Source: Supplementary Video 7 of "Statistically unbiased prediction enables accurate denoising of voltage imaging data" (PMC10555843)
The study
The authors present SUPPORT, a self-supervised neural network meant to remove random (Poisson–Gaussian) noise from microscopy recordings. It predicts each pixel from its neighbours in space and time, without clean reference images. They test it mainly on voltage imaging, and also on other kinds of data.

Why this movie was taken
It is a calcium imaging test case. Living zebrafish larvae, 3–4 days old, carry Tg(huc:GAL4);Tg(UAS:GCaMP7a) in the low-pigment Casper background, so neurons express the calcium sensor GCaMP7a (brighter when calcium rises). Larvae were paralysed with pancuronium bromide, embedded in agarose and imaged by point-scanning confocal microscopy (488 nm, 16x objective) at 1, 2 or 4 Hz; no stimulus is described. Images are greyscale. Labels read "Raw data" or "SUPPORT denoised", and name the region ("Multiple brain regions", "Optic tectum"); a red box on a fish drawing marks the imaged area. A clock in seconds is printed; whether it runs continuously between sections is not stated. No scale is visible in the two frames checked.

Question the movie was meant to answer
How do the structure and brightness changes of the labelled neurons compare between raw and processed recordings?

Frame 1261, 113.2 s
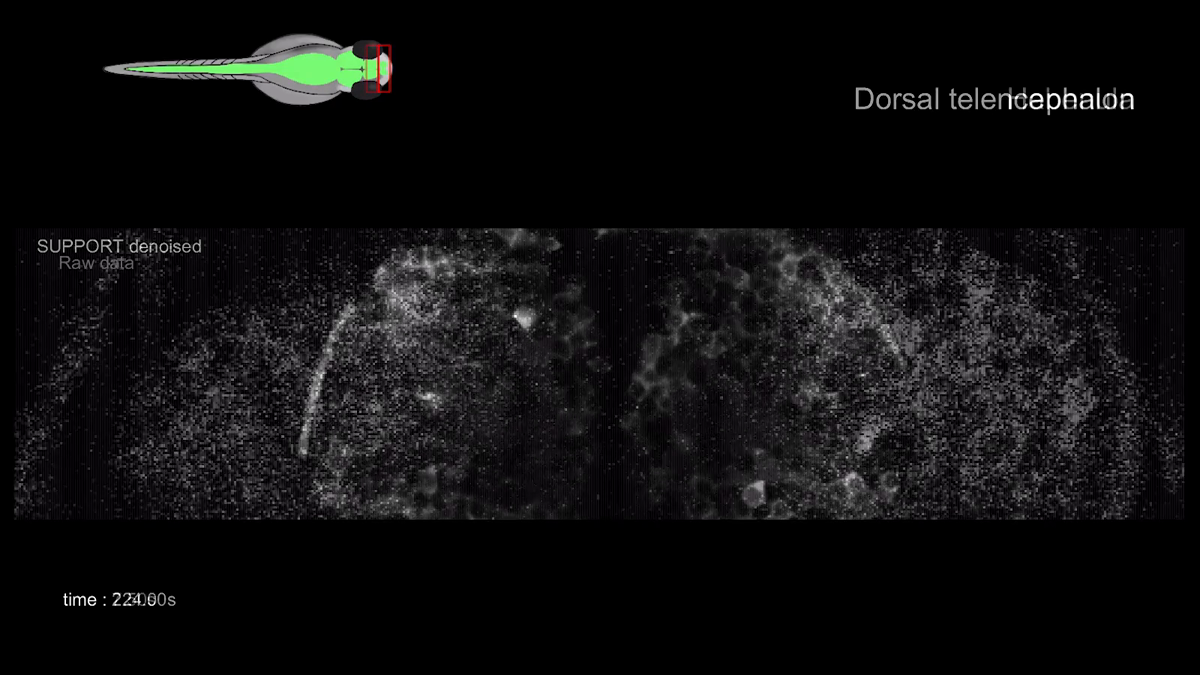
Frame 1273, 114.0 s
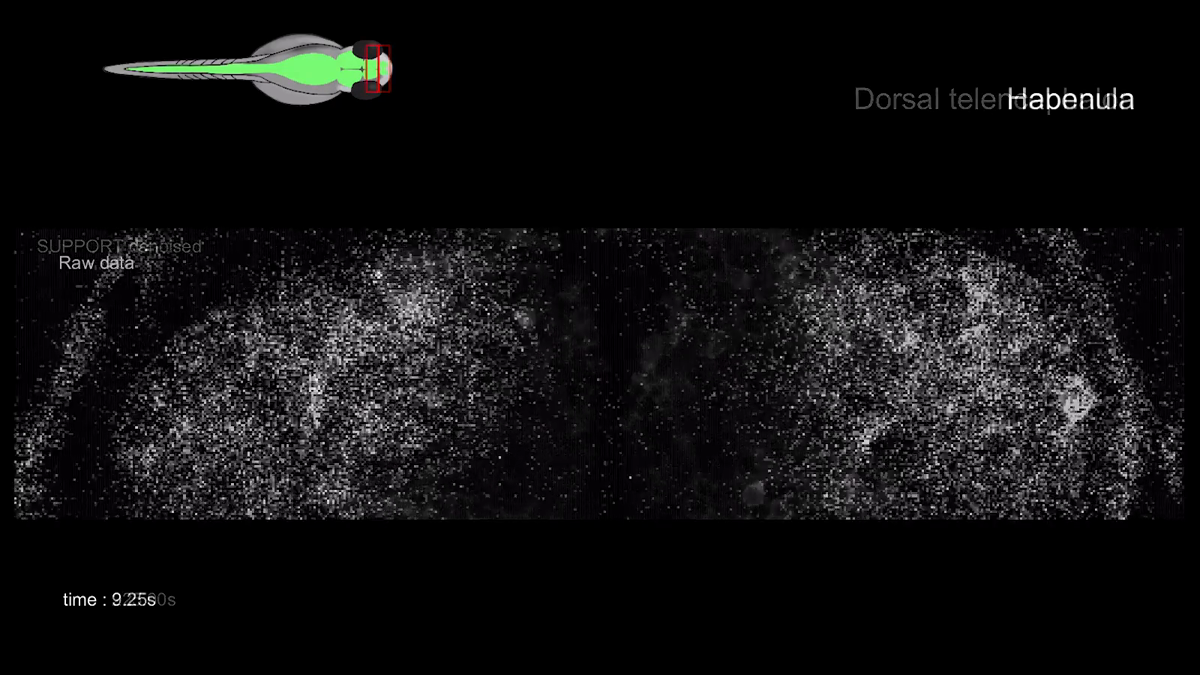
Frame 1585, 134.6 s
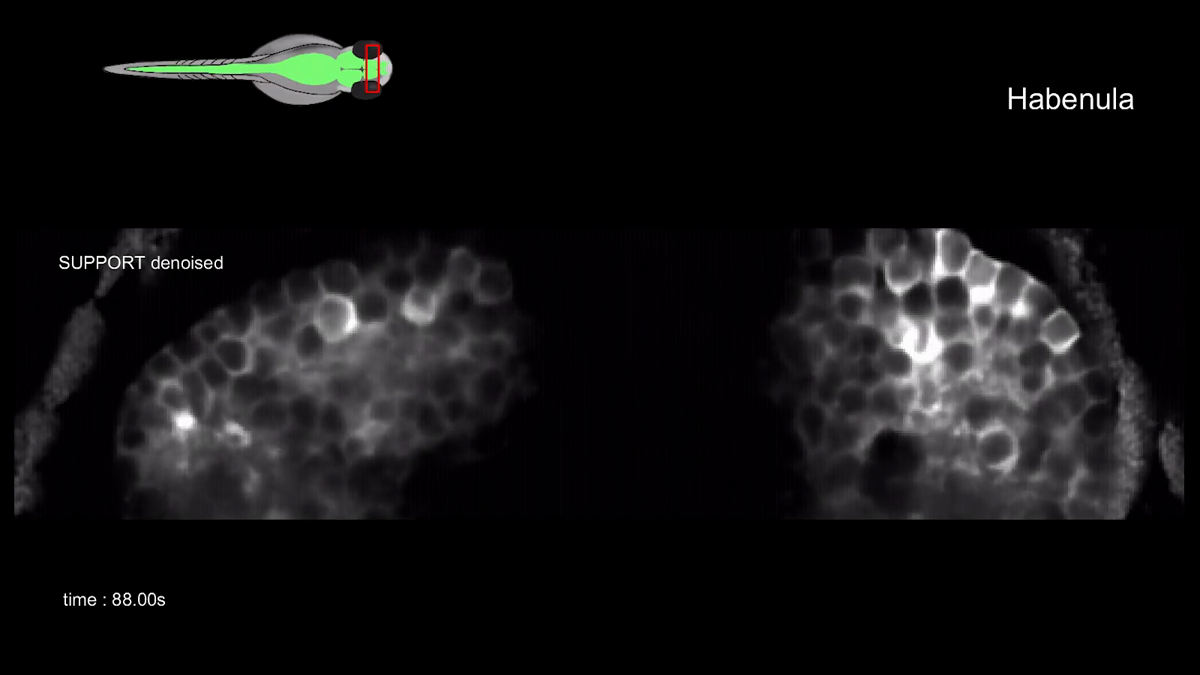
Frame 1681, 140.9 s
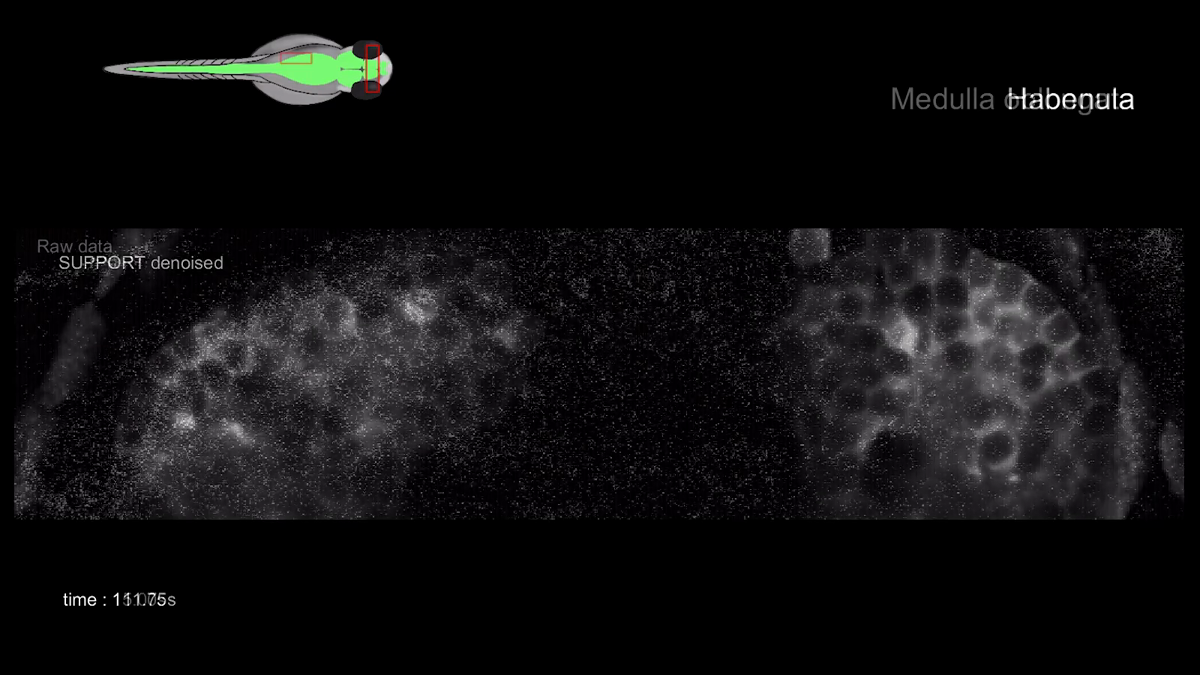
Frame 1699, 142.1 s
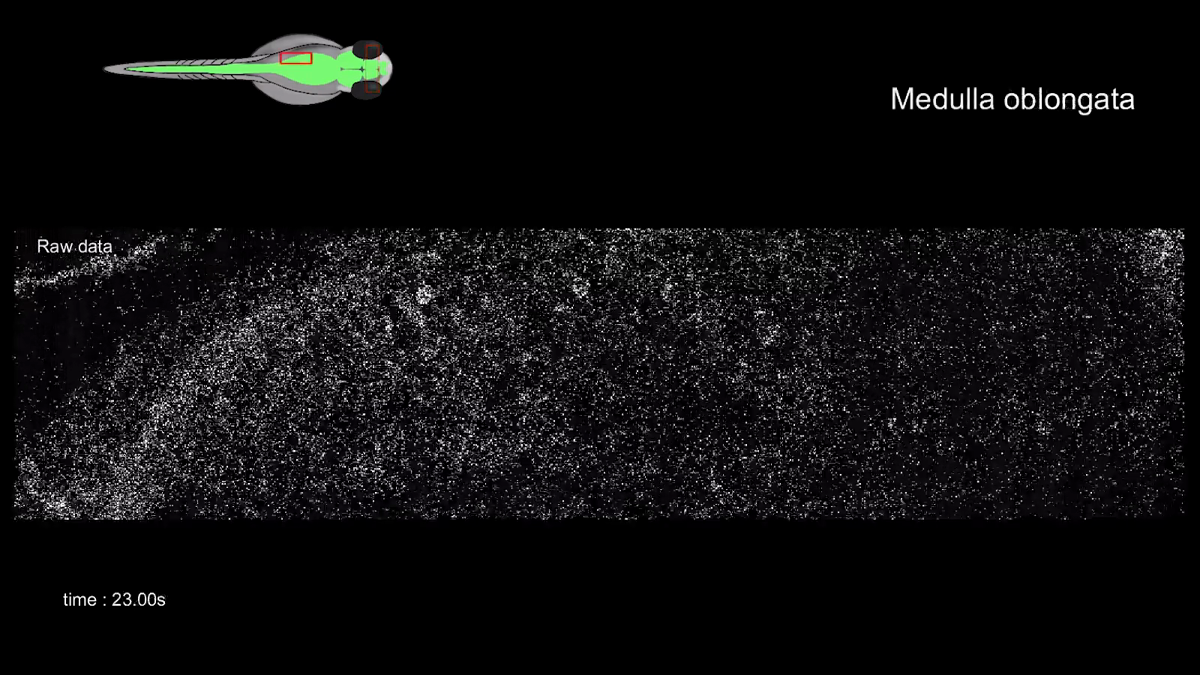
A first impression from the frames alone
Fine neurites of both habenulae flash together while the cell bodies follow their own, largely one-sided schedules. Frames and notes show neurites in both lobes flashing for a few seconds at clock times near 27, 48-49, 88-89 and 95.5 s, while somata differ by lobe and do not copy the flashes. In other work some afferents reach both habenulae. Inference: one bilateral input, or a few afferent axons crossing in the habenular commissure, delivers the same signal to both sides, and each lobe's cells gate it separately. An input-output mismatch seen inside one plane is unusual for a demonstration movie.

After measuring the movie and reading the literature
Left and right habenula zones pulse together
In one resting zebrafish larva, matching zones at the lower (presumed rear) part of the left and right habenulae brighten together, but the cell bodies beside the nerve fibres share the signal, so the claimed split between a common input and independent cells is not shown.

The test this claim most needs, a neurite signal distinct from the cells beside it, came out against it. Three others cannot be run here: axon-before-soma timing (1.25 s samples), labelled afferents with a commissure cut, and a second fish.

The habenulae are paired nuclei with cells around a neuropil core. The first reader proposed that neurites on both sides flash together while somata keep lobe-specific schedules, and inferred one bilateral input gated on each side.

What is seen: neuropil in the lower part of the two lobes shares a signal (r=0.58 without the brightest cells; 0 of 399 shifts as high). This held for 7/7 boundaries and in a held-out period when the right lobe was raw (0.44-0.59). Drift was at most 0.4 pixel, and upper neuropil was negatively correlated (about -0.34), against common gain. Fine high-pass structure also correlates across lobes in held-out blocks, but variably: 0.16-0.57 outside soma discs, better (0.48-0.72) once soma rims are included.

What speaks against the split: somata near the neuropil follow the opposite lobe's neuropil in 16/27 left and 20/25 right cells, much like neuropil tiles (10/19, 22/27). Removing near-soma means leaves r=-0.18, and surround subtraction leaves -0.19, although either step also removes truly shared drive. Only distant somata stay out: 1/11 left and 3/19 right follow. So the division is by territory, not neurite against soma, and haze cannot be separated from real firing.

The event list is weak. Both area means reach z>=1 at 2 of 6 listed times; the sharp left neurite peaks five times, and the named right neurites reach z>2 in none of the five. Strong cells at 48-49 and 88-89 s are mainly one-sided.

The best explanation is common drive to matched territories, including cells. Bilateral afferents are established, but habenular dendrites fill the same neuropil, one active right soma joins bright neurites, and 3 of 4 other regions are also bilaterally correlated. Axonal source, crossing and gating are untested.

The source paper shows habenula frames and soma traces only (Supplementary Figs 54e, 55b). The nearest opened paper reports light-evoked neuropil activity that correlates with and precedes somata. What is left is a spontaneous left-right territory correlation in one fish, for which I found no report in a limited search. The authors' deposited 4 Hz data could test timing.

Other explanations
(a) Synchronously firing habenular cells and their own dendrites make the flashes (about 0.3 as whole story). For: near somata 16/27 and 20/25; fine structure correlates better with soma rims included; one right soma is continuous with a bright stalk at frames 1341 and 1621. Against: fine structure outside soma discs is still synchronous in 3/6 held-out tests.
(b) Brain-wide state change (about 0.4, compatible with common drive). For: 3/4 other regions bilaterally correlated, possibly including gain. Against: upper neuropil about -0.34, distant somata flat.
(c) Reader's reading: few bilateral axons with separate gating per lobe (about 0.1). For: distant somata do not copy. Against: near somata do, and named neurites match 0/5 at z>2 on the right.
(d) Gain, focus or motion (about 0.04). Against: <=0.4 px, skin-regressed 0.55, no common sign across the field.
(e) Denoiser-made coupling (about 0.03). Against: raw right lobe follows denoised left, 0.44-0.59.
(f) Haze within a lobe mixes neuropil and near somata (likely, about 0.5 that it matters); it cannot readily cross the dark midline.

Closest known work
Nearest: PMC5670518 (passages read): light-evoked habenular neuropil calcium correlates with and precedes somata; neuropil contains habenular dendrites. Same compartments and same neuropil-soma link; differs in being evoked and left-dominated. Left as new: only spontaneous left-right synchrony of a lower territory, in one fish.
PMC4844923 (passages read): bilateral afferents, some vENT fibres decussating in the habenular commissure; no activity.
PMC2666075 (passages read): EmT neurons innervate both larval habenulae.
PMC9450562 (passages read): spontaneous somatic habenular activity, covariance near zero; nuclear sensor, no neuropil; cites forebrain drive (Bartoszek 2021).
PMC2292717 (passages read): unipolar habenular neurons with dendrites in central neuropil.
PMC3969106 (passages read): lateralised light and odour responses.
Bartoszek 2021 and Jetti 2014 seen only as citations, not opened.

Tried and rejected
Hand-picked boxes r=0.64: circular, replaced. Whole-lobe tiles: neuropil pairs p=0.09 and somata at least as synchronous (SL-SR population r 0.60 vs 0.46); partials -0.09 and 0.07. These mixed upper and lower zones, but their message, no neurite-specific synchrony, came back within the lower zone. Small raw-right ROIs mixed: left neurite vs right neurite box 0.01, vs deep box 0.59. My first submission relied on surround-subtracted somata (0.05) without giving neuropil the same test; doing so abolished neuropil synchrony too. Injected shared events were recoverable with the all-soma residual test (mean r 0.44 at 2 sd), so that test has power; the near-soma version was not calibrated. CANNOT RUN: axon-before-soma order (1.25 s sampling), source labelling, commissure cut, other fish.

